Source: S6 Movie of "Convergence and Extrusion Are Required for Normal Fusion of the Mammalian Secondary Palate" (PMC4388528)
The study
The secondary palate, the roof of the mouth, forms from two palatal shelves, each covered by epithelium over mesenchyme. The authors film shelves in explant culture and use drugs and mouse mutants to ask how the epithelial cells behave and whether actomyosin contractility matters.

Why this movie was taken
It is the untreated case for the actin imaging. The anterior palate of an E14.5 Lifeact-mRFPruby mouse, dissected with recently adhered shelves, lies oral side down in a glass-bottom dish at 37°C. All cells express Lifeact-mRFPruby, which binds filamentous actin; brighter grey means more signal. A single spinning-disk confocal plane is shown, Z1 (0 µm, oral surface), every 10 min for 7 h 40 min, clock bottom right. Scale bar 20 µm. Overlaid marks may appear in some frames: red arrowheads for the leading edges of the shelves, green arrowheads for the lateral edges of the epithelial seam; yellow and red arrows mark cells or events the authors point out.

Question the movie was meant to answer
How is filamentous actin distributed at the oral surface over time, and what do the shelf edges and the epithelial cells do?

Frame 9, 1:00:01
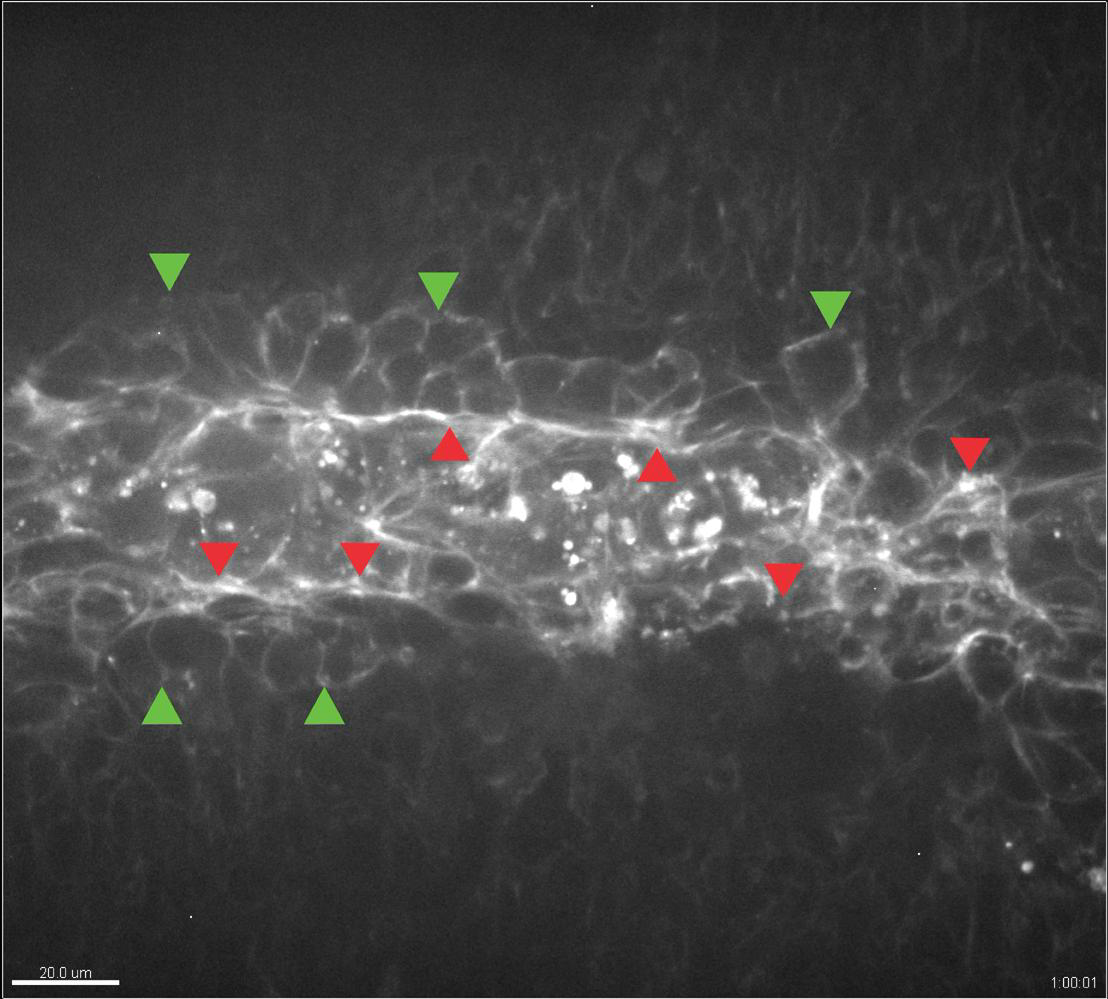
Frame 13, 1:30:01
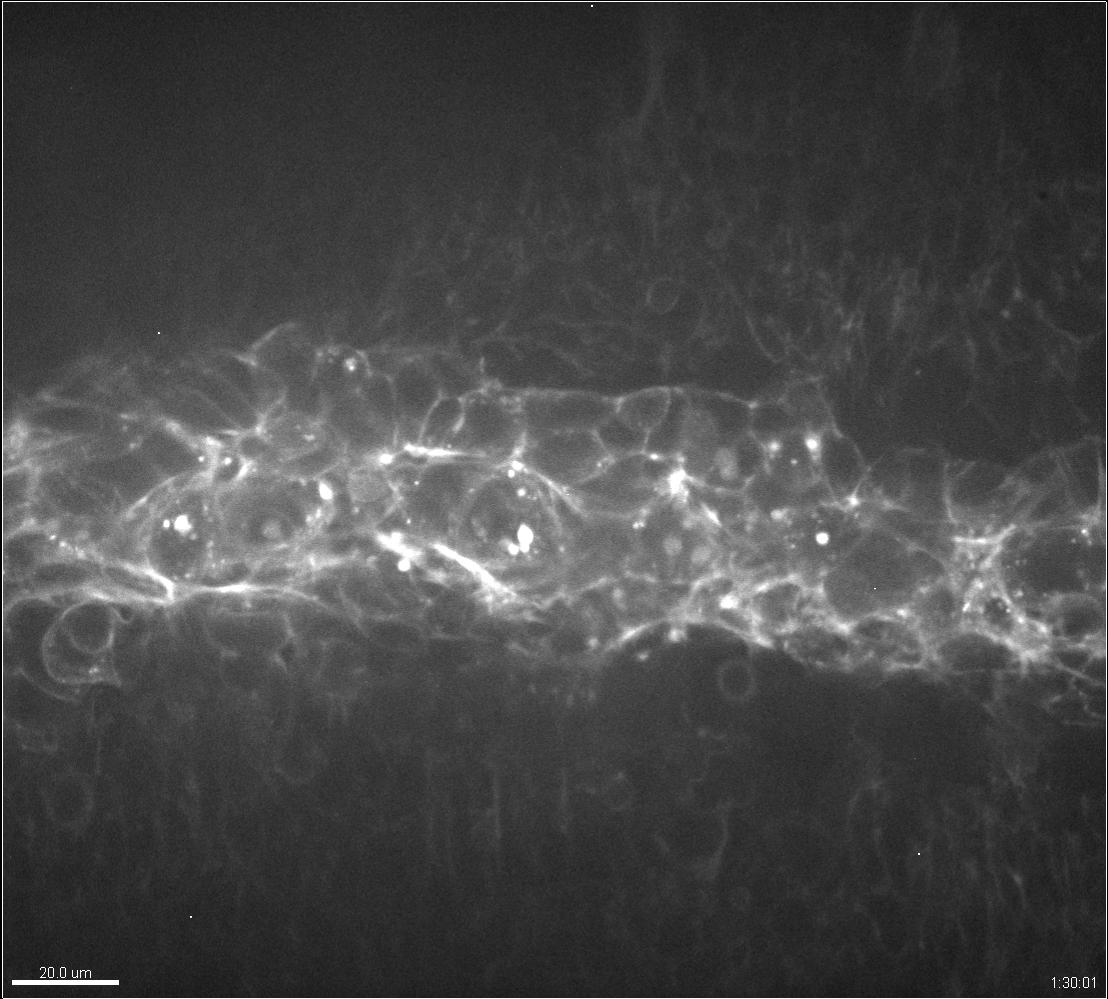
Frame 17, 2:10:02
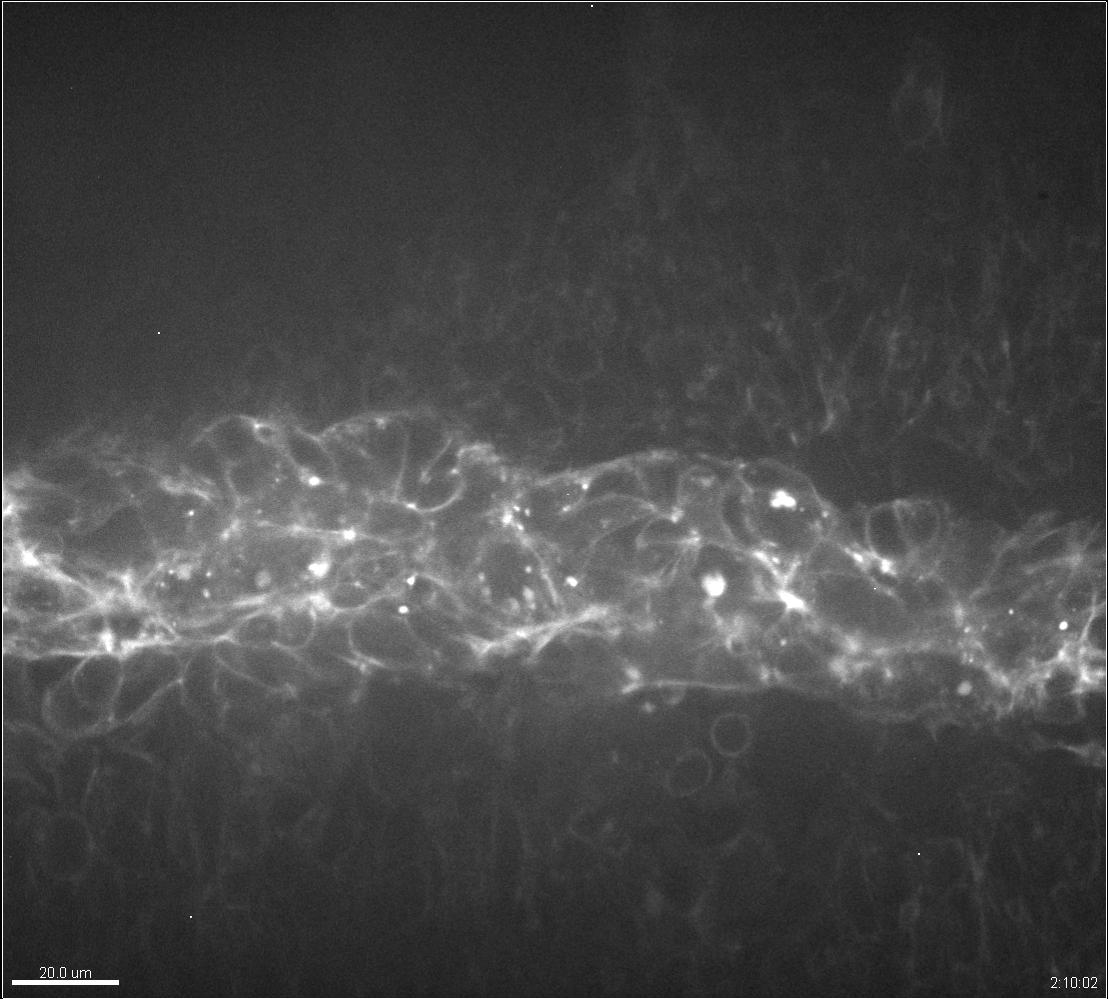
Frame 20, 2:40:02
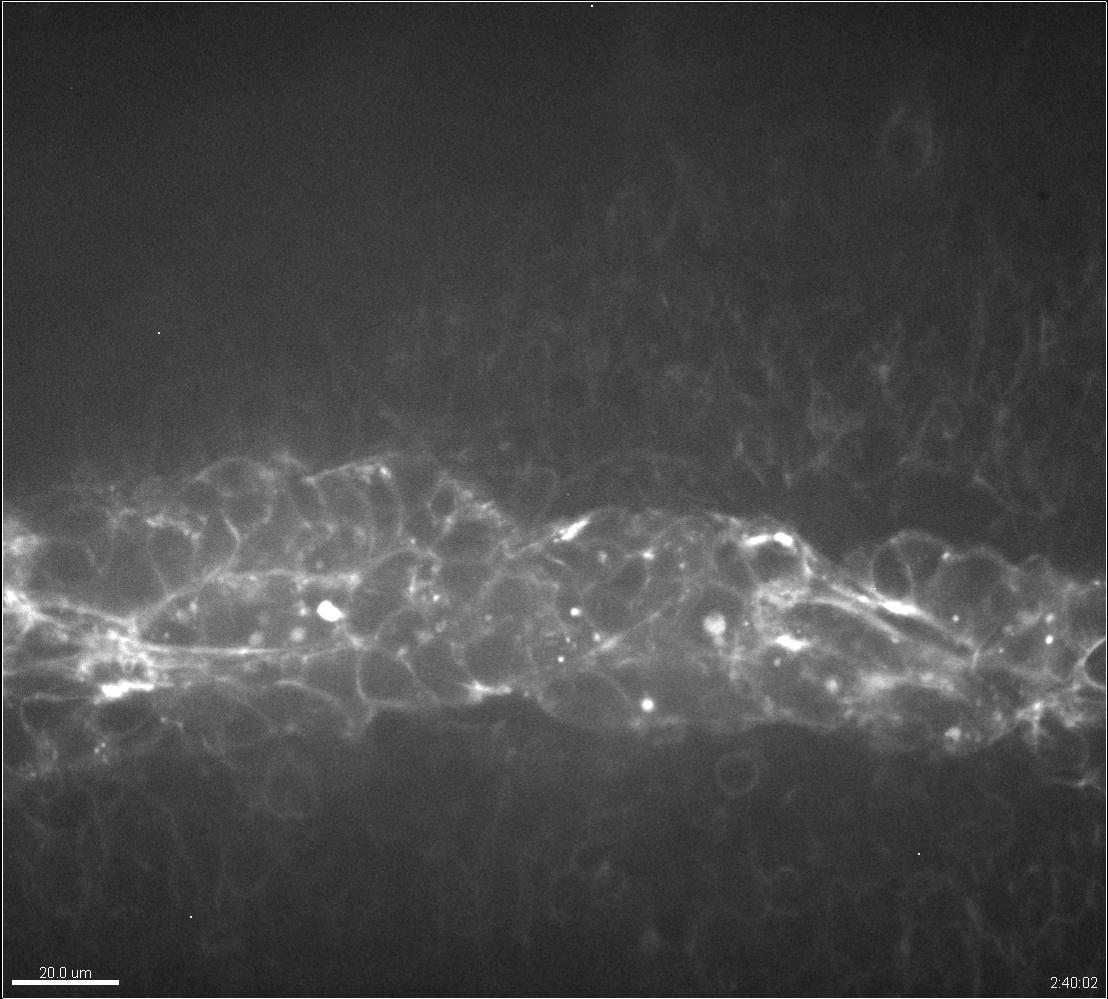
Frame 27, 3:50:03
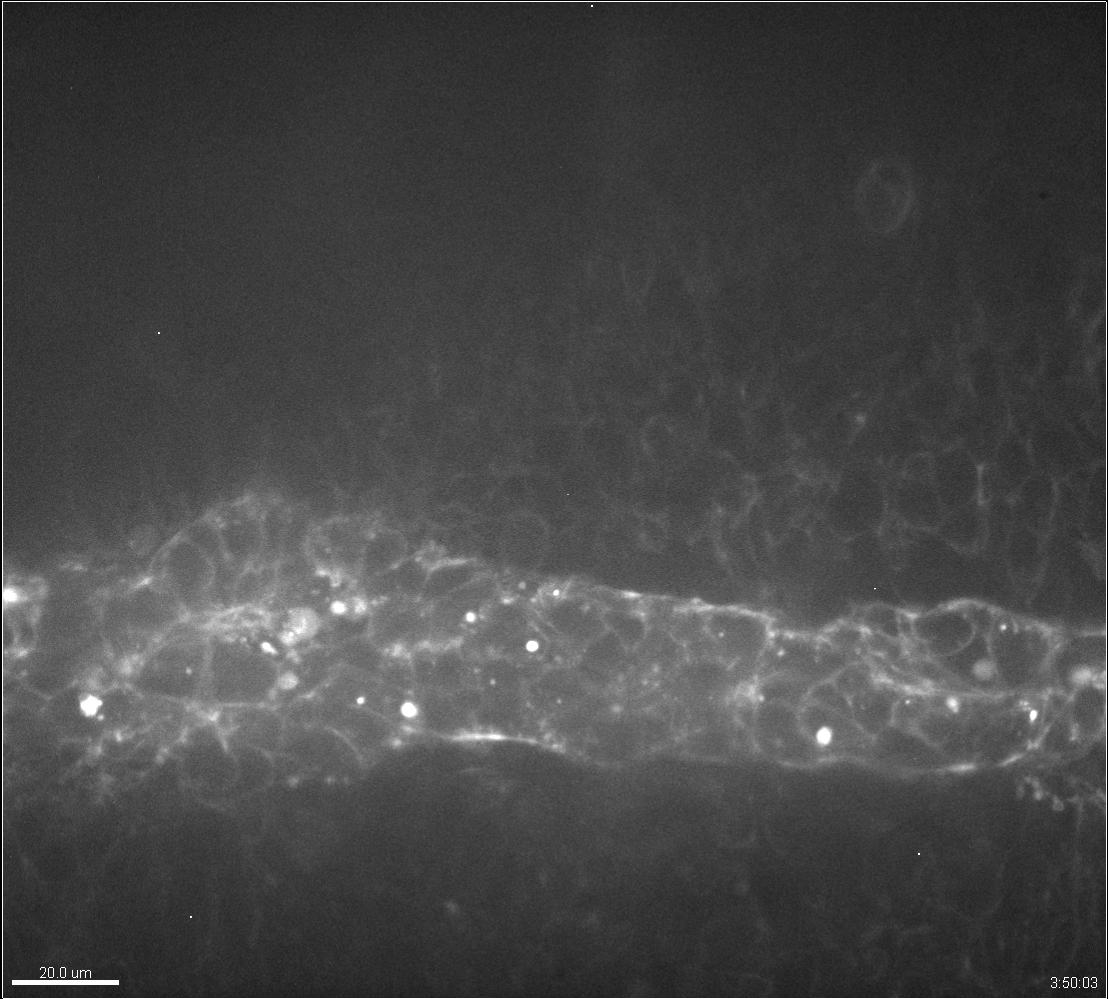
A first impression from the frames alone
An outsized midline profile holding many bright bodies persists for over two hours and shrinks as its contents dim; possibly a trapped periderm cell acting as a phagocyte. Seen: from about 1:00 a rounded profile roughly 25-30 µm long, two to three times its neighbours, holds several bodies, some intense and some grey and round. By 2:20-3:20 it is lens-shaped between long F-actin bundles, its contents dim and it looks emptier; by 3:50 only a smaller remnant remains. Established: periderm cells are large and flat and can be caught in the seam, and epithelial cells can engulf dead neighbours. Inference: one trapped, large periderm-like cell may collect debris from several cells, so clearance would be concentrated in a few cells. Depth change before about 1:30 weakens identity over the earliest frames, and the profile could instead be a debris-filled cavity.

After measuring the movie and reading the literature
Large debris-filled seam profile; one-cell clearance not shown
One unusually large outline packed with bright bodies sits in the middle of the fusing palate seam, but the explant kept moving through the focal plane and no marker shows what the outline is, so one cell clearing debris for two hours is not demonstrated.

First, what could not be tested: whether this outline is one cell, which cell type, whether its bodies are inside it, and whether they are digested. Lifeact alone marks none of these, and the full z-stack is not available.

What is seen is one profile in one explant. At 1:10 it measures about 41 x 25 µm, larger than first stated, with around a dozen bright bodies; by 3:30-3:50 the remaining space is about 26 x 11 µm with one or two (hand-placed ellipses, scale). Steady mean brightness argues against bleaching. Bright bodies have not all faded: several, some saturated, lie against its upper-right end.

Depth confounds the history. The same structure is at 20 µm at 0:00, 5 µm at about 0:50 and the oral plane at 1:10-1:20 (r=0.68 to Z2 20 min earlier against 0.29 at equal time). At 1:00-1:30 all six regions tested, mesenchyme included, share a 20-30 min lag, so the explant as a whole was moving through focus. One mesenchymal region shows the lag continuing at eight of eight later times; two others are too weak or ambiguous. Against my reading, the profile itself stops following that lag after about 1:40: it looks similar in both planes at once and changes smoothly from frame to frame. A tall object, or true shrinkage in place, therefore remains possible.

Nor is it plainly a single space. Two rounded units appear by 1:20-1:30, and a line divides the late lens in five of five time points from 3:20 to 4:00. That line is above mesenchymal noise but no more prominent than random structures in the seam, so it suggests a cell border without proving one. I put a cluster of seam cells with apoptotic bodies at about 45%, a large periderm-like phagocyte at 25%, an enclosed debris pocket at 20%, a binucleate cell at 10%.

In the one other Lifeact explant opened, treated with blebbistatin, one smooth actin ring encloses several bodies from 1:30 to 3:30, with an actin-coated body just outside it. It shows that many-body profiles can recur, not that uptake or its myosin dependence was tested.

The source figures include the explant and report oral displacement, extrusion and caspase-3; in the text read, the profile and engulfment are not discussed. Macrophage uptake of seam fragments and periderm leaving the seam are published. This is an unproven new case of a known kind. Decisive test: the full z-stack with membrane, keratin 6 or 17, F4/80 and phagosome labels.

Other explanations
A. One large periderm-like phagocyte (about 25%). For: at Z4 0:00 and Z1 1:10-1:30 it looks like one broad, actin-grainy cell with a central dark disc and bodies around it; large size suits squamous periderm (established); the late outline is stable in place. Against: two rounded units and a late line; the disc and ball may be a nucleus with nucleolus or a vacuole with a corpse; emptying is confounded by depth; bodies persist at the edge. No marker; a macrophage is equally open.
B. Debris-filled pocket between joined shelves (about 20%). For: bright debris lies in the open gap at 0:00-0:20. Against: grainy signal and dark discs look cellular. Lifeact cannot separate inside from outside.
C. Binucleate cell or fused pair (about 10%). For: two dark compartments side by side; the line is not proved to be a border. Against: it looks like cortical actin; no nuclear label.
D. Display artefact making the outline: rejected. Frames are duplicated and bodies saturate, but mean intensity is steady (71-72) from 1:00 to 3:50.

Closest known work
Nearest: PMC5670099 (opened, passages): apoptotic DNA fragments in disintegrating seam epithelium, taken up by F4/80 macrophages near the seam. Same tissue and debris; fixed sections, mesenchymal macrophages. Left as new: only a live view of 1 large many-body profile here and 1 ring under blebbistatin, holder unidentified.
PMC4388528 (source, opened): same movie; displacement, extrusion, apoptosis; profile not discussed.
PMC5484519 (opened, passages): keratin-17-GFP periderm leaves the seam for oral and nasal triangles; no uptake in passages found.
PMC9188751 (opened, passages): Krt6a-lineage periderm in triangles and trails, likely apoptotic debris noted; no hit for phagocytosis or engulfment.
PMC6274911 (opened; no match for the terms).
PMC5712531, PMC11390485 (abstracts only): non-professional cells, including mouse hair follicle stem cells, clear corpses; other tissues.

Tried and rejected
Whole-field Z1 to Z4 matching (r 0.1-0.2) was not used. The first matching script returned nothing and was rewritten. Body counts from hand-placed ellipses fluctuate and serve only for the early-late contrast. The divider as proof of two cells was dropped: seam control scans are as prominent. My first report said the late lag was simply undetermined; one mesenchymal region shows it continuing, two do not, and the profile does not follow it. I also first placed the coated body inside the S11 ring; it lies just outside. Seam-specific oral displacement as the sole cause at 1:00-1:30 was rejected, since mesenchyme shares the lag.

